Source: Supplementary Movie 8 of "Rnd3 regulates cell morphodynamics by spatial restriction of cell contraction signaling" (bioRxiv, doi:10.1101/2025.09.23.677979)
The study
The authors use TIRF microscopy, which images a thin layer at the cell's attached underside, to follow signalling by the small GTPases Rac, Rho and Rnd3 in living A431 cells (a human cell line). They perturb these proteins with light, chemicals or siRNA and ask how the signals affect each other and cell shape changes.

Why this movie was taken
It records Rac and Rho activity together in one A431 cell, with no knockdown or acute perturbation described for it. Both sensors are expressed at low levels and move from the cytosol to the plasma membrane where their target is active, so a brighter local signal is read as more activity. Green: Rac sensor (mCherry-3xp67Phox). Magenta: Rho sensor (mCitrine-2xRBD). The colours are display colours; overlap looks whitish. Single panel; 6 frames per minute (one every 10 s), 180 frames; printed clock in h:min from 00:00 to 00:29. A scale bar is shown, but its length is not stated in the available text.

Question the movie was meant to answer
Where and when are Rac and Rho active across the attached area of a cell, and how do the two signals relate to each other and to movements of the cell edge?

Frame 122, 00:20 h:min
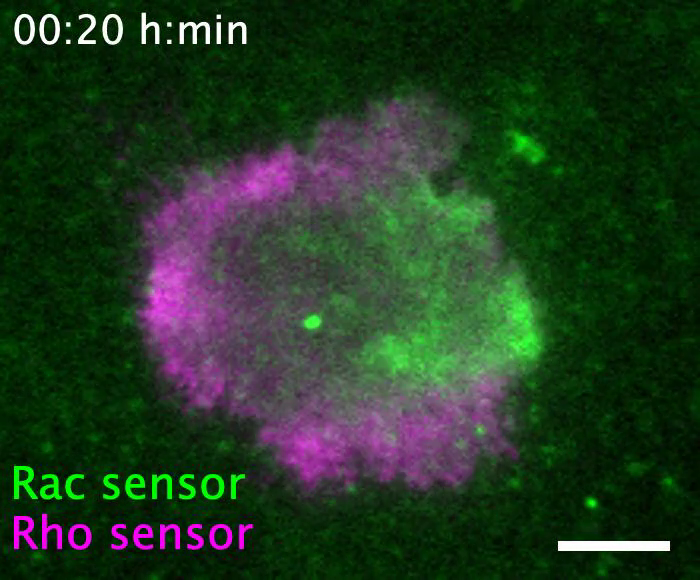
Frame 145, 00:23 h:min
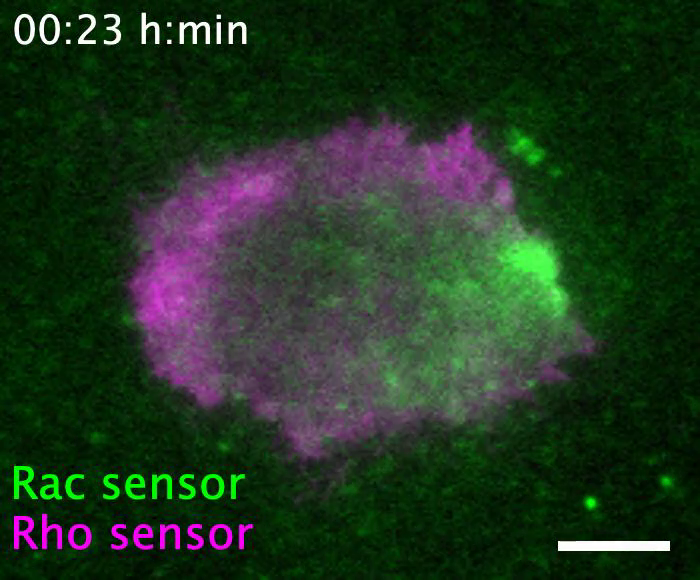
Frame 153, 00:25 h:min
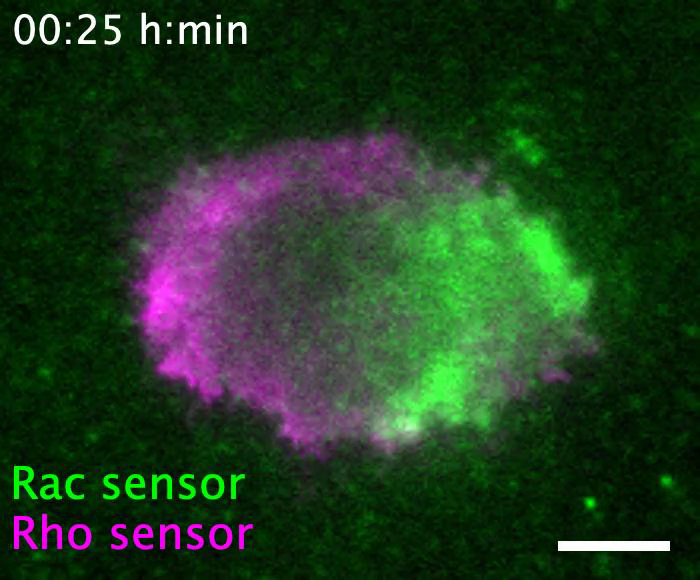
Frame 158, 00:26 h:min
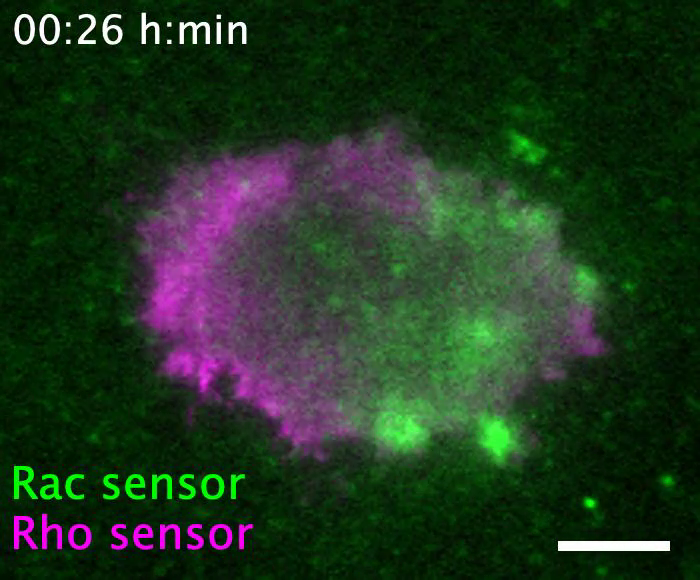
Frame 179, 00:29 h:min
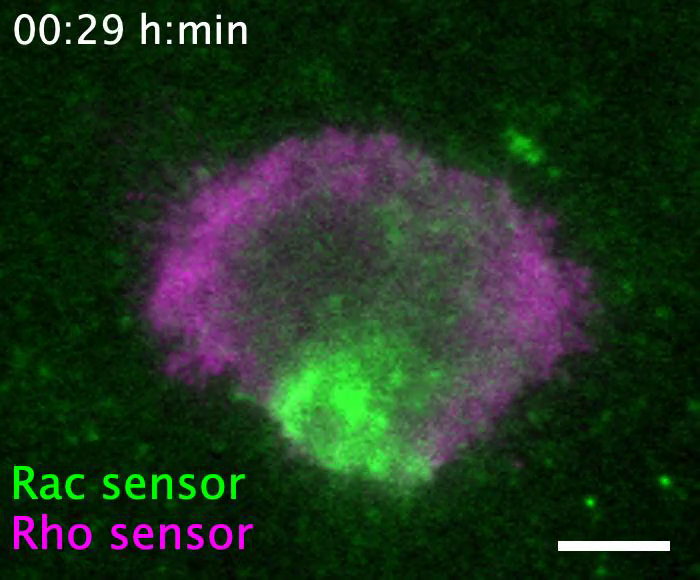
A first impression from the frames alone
Dominant Rac site seems to travel round the perimeter in one direction for about 11 min, with Rho occupying the ground behind it. Frames: strong Rac appears in the old-rear flank lobe (about 00:18), then the adjoining cleft (00:21), mid-front (00:22-00:24), the old-front side of the front (00:25-00:26), and finally along that side toward the rear (00:27-00:29). Rho fills the flank lobe, then the cleft lobe, then the foremost tip and its neighbouring edge, in the same order. The notes treat these as separate staggered pulses. Inference: they may form one slow circumferential Rac wave with a Rho wake, so front turning would be wave propagation. Against this, mid-front Rac was also active at 00:19-00:20, so the order is not perfect.

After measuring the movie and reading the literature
Rac hotspots hop; travelling wave not shown
In one cell the strongest Rac signal ends up on the opposite flank after 11 minutes, but it gets there through six on-and-off edge episodes that include backward steps, so a single wave running round the edge is not shown.

What cannot be tested comes first. This is one cell and the only movie with a Rac sensor, so a preferred turning direction cannot be established, and nothing was perturbed that would reveal a cause.

The reader asked whether the strongest Rac signal travels round the edge as one slow wave with Rho filling the ground behind it. I measured both sensors along the edge by angle and time. The net displacement is real: the Rac-weighted direction turns from +39 to -98 degrees, clockwise on screen. The steady one-way journey is not. The brightest site goes from the upper flank to the middle of the front, back up to the cleft, down to the front, where it stays for over three minutes, and then to the lower flank. Net travel is 190 of 450 degrees.

Of six Rac episodes, three stand nearly still, one drifts backwards and two, both on the lower flank, drift the claimed way; this holds for three band widths and a fixed centre. Two of five hand-offs cross a stretch of edge that stays dim, so Rac did not visibly pass through it. Two others have only shallow dips, so spread between neighbours is not excluded, and the last is a partial slide.

There is a hint of order. Rac tends to reappear about 30 degrees further clockwise two to three minutes later. The site order gives p = 0.02 to 0.08 depending on grouping, and the Rac bias gives p = 0.08 to 0.15. Rho following Rac lies more on the side already passed, at p = 0.02 to 0.06, which counts against my reading. These are uncorrected tests on a window chosen after looking. The bias has the same sign in frames 1-45, the opposite sign in frames 46-108, and is near zero over the whole movie.

In four sectors Rho peaked 1.7 to 3.7 minutes after Rac at the same place. After the first mid-front pulse almost no Rho followed, and the latest sectors end too early to judge.

Three movies without Rac gave mixed proxies: a weak clockwise edge bias in Movie 9, both signs in Movie 3, mostly the other direction for the sensor in Movie 5.

The paper already reports local Rac, then Rho, in the same part of the edge in stochastic cycles (Fig. 6a), as did the same group before. Protrusion waves round the perimeter are known in spreading cells. What remains is the idea that used, Rho-occupied edge biases the next Rac site. This cell neither shows nor excludes it.

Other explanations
1. Stepwise biased progression: a used, Rho-occupied stretch makes the next Rac episode more likely on the unused side. For: the trailing-Rho asymmetry (p 0.02-0.06), Rac ridge, anticorrelation of Rac and Rho (-0.64 at zero lag). Against: mid-front re-used within about 2 min, one backward episode, only 6 episodes, no correction for post hoc window or several tests. About 20%; a weak form is compatible with the best explanation.

2. One continuous circumferential Rac wave with a Rho wake. For: net shift and final slide. Against: backward leg, still episodes, dim gaps in 2 of 5 hand-offs, wrong order of mid-front and cleft, no Rho after the first mid-front pulse. About 8%.

3. Artefact of drift, bleaching, debris or centroid: results persist with a fixed centroid and three band widths. About 2%. No volume marker in this movie, so contact or folding may affect brightness.

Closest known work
Nearest: PMC10724141 (opened by passage; Nanda 2023, same lab): Rac with protrusion, then Rho with retraction. Same local succession; nothing on order round the edge in the passages read.

PMC3914813 (opened by passage): reviews lateral waves round the circumference of spreading cells (citing Doebereiner 2006) and bulges moving along the edge in both directions. Same geometry; actin model, no Rac/Rho imaging.

PMC7380942 (opened by passage): Rac1/RhoA waves front to rear through the cell. Same proteins, different axis.

PMC6413885 (opened by passage): excitable waves spreading laterally along the cortex, mainly Dictyostelium.

PMC10553818 (opened by passage): local Rac inhibition destabilises fronts in HL-60 cells; lateral edges most responsive. Close to rival 1.

PMC4766498 (opened by passage): Rho GTPase timing at fibroblast edges; no lateral wave passage found. PMC3305346 abstract only: curvature waves in Dictyostelium.

Left as new: only the unproven order of sites in this one cell.

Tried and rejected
Debris near 45 deg first merged with the cell; masked. The continuous wave was tested by brightest-angle path, within-episode slopes, site-order permutation, space-time correlation, block rotation and, after review, hand-off gaps, band width, fixed centroid and Rac-to-Rho asymmetry. The slope measure does detect the visible final slide. Corrected from my first version: two lower-flank episodes drift, not one; f1-45 has the same bias sign as f108-180, only f46-108 is opposite; the Rho asymmetry, which favours a trailing Rho zone, had been left out. Block boundaries and onsets were set by hand, and tests are uncorrected for multiplicity. Cannot be run: several cells with both sensors, and perturbation of coupling between sites.

